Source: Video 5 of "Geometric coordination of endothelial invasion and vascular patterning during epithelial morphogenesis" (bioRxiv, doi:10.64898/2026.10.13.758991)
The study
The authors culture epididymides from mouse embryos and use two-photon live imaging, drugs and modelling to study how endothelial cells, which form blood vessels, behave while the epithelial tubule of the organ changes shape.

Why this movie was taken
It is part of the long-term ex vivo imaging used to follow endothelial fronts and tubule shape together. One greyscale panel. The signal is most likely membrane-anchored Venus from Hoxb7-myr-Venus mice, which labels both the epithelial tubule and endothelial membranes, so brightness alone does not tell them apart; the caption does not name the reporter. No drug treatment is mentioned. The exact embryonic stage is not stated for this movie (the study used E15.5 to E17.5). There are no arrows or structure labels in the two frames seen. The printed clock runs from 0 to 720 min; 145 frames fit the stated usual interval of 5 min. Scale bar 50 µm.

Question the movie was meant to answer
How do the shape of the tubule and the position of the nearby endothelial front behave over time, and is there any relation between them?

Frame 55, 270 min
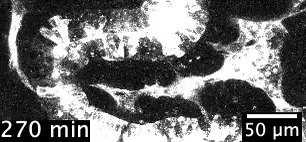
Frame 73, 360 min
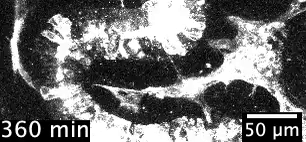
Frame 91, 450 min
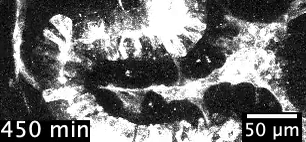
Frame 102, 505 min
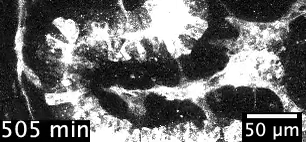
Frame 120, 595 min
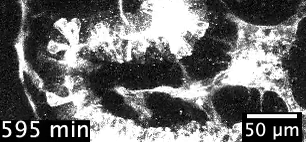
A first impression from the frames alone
Endothelium on both sides of the bend moves the same way as the bend. Frames: from roughly 280 min the trunk and fork of the outer strand shift toward the tubule while the bend moves toward the junction and the central strand moves back. By eye the outer trunk moves about 10 µm and the midline about 15 µm. The notes describe the inner co-movement and treat the outer branch as partly left behind, but not that the outer trunk follows. Inference: if the bend only pushed the inner endothelium, the outer strand should stay put, so its following suggests a coherent block of tubule, mesenchyme and vessels moving together, or an outer strand tethered to the epithelium. The inner tip's extra shortening would then be the truly endothelial part. A slow rotation through the plane remains possible.

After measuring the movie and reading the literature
Outer vessel shift is mostly whole-field tissue movement
In one cultured mouse epididymis the blood vessel outside a tubule bend does move the same way as the bend, but so do six of six other regions in view, so most of its shift is shared movement of the sample and no extra following by the vessel can be shown.

First, what could not be tested: one optical channel and no z-stack mean that stage drift, flow of the explant and slow tilt cannot be separated, and a tether between vessel and tubule cannot be tested without cutting.

The first reader saw the vessel outside a bending epididymal tubule move in the same direction as the bend and as the vessel inside the fold, and asked whether tissue and vessels move as one block or the outer vessel is tethered.

The movement is real. The outer strand is nearly still until about frame 55, then shifts about 10 µm toward the tubule by frame 138, while the bend shifts about 14 µm. A synthetic test tells a pinned outer strand (0.02 px) from a following one (11 px).

It is not special to the bend. Six of six other regions move the same way, by 3.6 to 18.7 µm, and a vessel at the far bottom right moves exactly as much as the outer strand, 9.8 µm. Three regions move less, so the shift is not uniform; the field shears. Over 57 choices of reference regions the outer strand's extra movement is 1.0 µm at the median, ranging from -4.5 to +5.6, so no extra following is shown. Against pure drift, the step-to-step coupling of outer strand and bend survives removal of shared motion (0.53 to 0.57, reached by 0 of 33 time shifts). Neighbouring tissue moving together would give this; it is not evidence for a tether.

The inner strand lies between two limbs that slide past each other: over the whole movie it moves by an amount between theirs at 12 of 12 positions. But it comes within 3 µm of their mean at only 5 of 12, and it shortens along its length while the limbs do not. So part of the published retraction may be passive carriage, but a real shortening of the strand remains. Cause is untested.

In Video 4 the outer strand moves 28 µm and the bend 22 µm, but the opposite network moves 60 µm the same way, and lower down the strand moves 20 µm beside tubule that moves 4. One of four movies opened could be measured.

The paper discusses only the inner retraction. Fig 4D shows the outer strand shifting without marking or measuring it; Fig 3 and the supplementary note do not treat it. Methods passages read give agarose against drift and no registration. In quail embryos most early endothelial displacement proved to be tissue flow. This is a new case of a known kind, in one movie, and mainly a caution to measure vessel movement relative to neighbouring tissue.

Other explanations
(1) Outer strand tethered to, or pulled by, the bend. FOR: partial correlation 0.53-0.57; small gap change (+2 µm by region match). AGAINST: residual following median +1.0, range -4.5 to +5.6; bottom-right strand moves as far; in Video 4 the lower outer strand moves +20 while the adjacent tubule moves +4. About 0.1 as main cause.
(2) Purely rigid stage drift. FOR: shared jitter. AGAINST: displacements differ +3.6 to +18.7 µm and the field shears. About 0.05 alone; likely a component.
(3) Slow tilt or z-shift. FOR: outer-strand mean signal falls 84 to 67 and partly recovers; a lower fork appears from about frame 82. AGAINST: no steady loss of sharpness; outer-trunk match scores at least 0.94. About 0.1; cannot be excluded.
(4) Independent active vessel migration: not tested separately.

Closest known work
Nearest opened: PMC2939056, quail embryo vasculogenesis. Image velocimetry shows that most gross medial movement of early endothelial cells is tissue flow; after subtraction the cells' own motion appears random. Same: endothelium carried by deforming tissue, and the need to subtract it. Differs: organ, stage, vessels on both sides of an epithelial bend, and no separate tissue channel here. Left as new: only this one-movie description in the epididymis. PMC10264076 (opened by keyword): epididymis vessels in 3D; no vessel motion alongside folding in the passages returned. PMC9225329 and PMC7873988: search results only, not opened.

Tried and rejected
Corrected from my first draft: (a) 'about 4 µm of local following' depended on three chosen references; with 57 sets it is not distinguishable from zero. (b) 'Retraction is mostly passive shear' is weakened: the strand shortens by about 12% relative to its limbs, and near x 198 it lags the limb mean by 12.7 µm. Rigid rotation: rejected. Threshold-based tip finding: rejected, it jumps. The bottom-right window match of a check stalled at the crop edge; flow used instead. Lower-limb values vary by method: template 30-41, flow 32-43, clipped window 24 µm; near x 100 lower-limb flow failed (2.5-10 µm), so x 110-198 was used. Vertical flow on the outer strand is aperture-limited and not relied on.

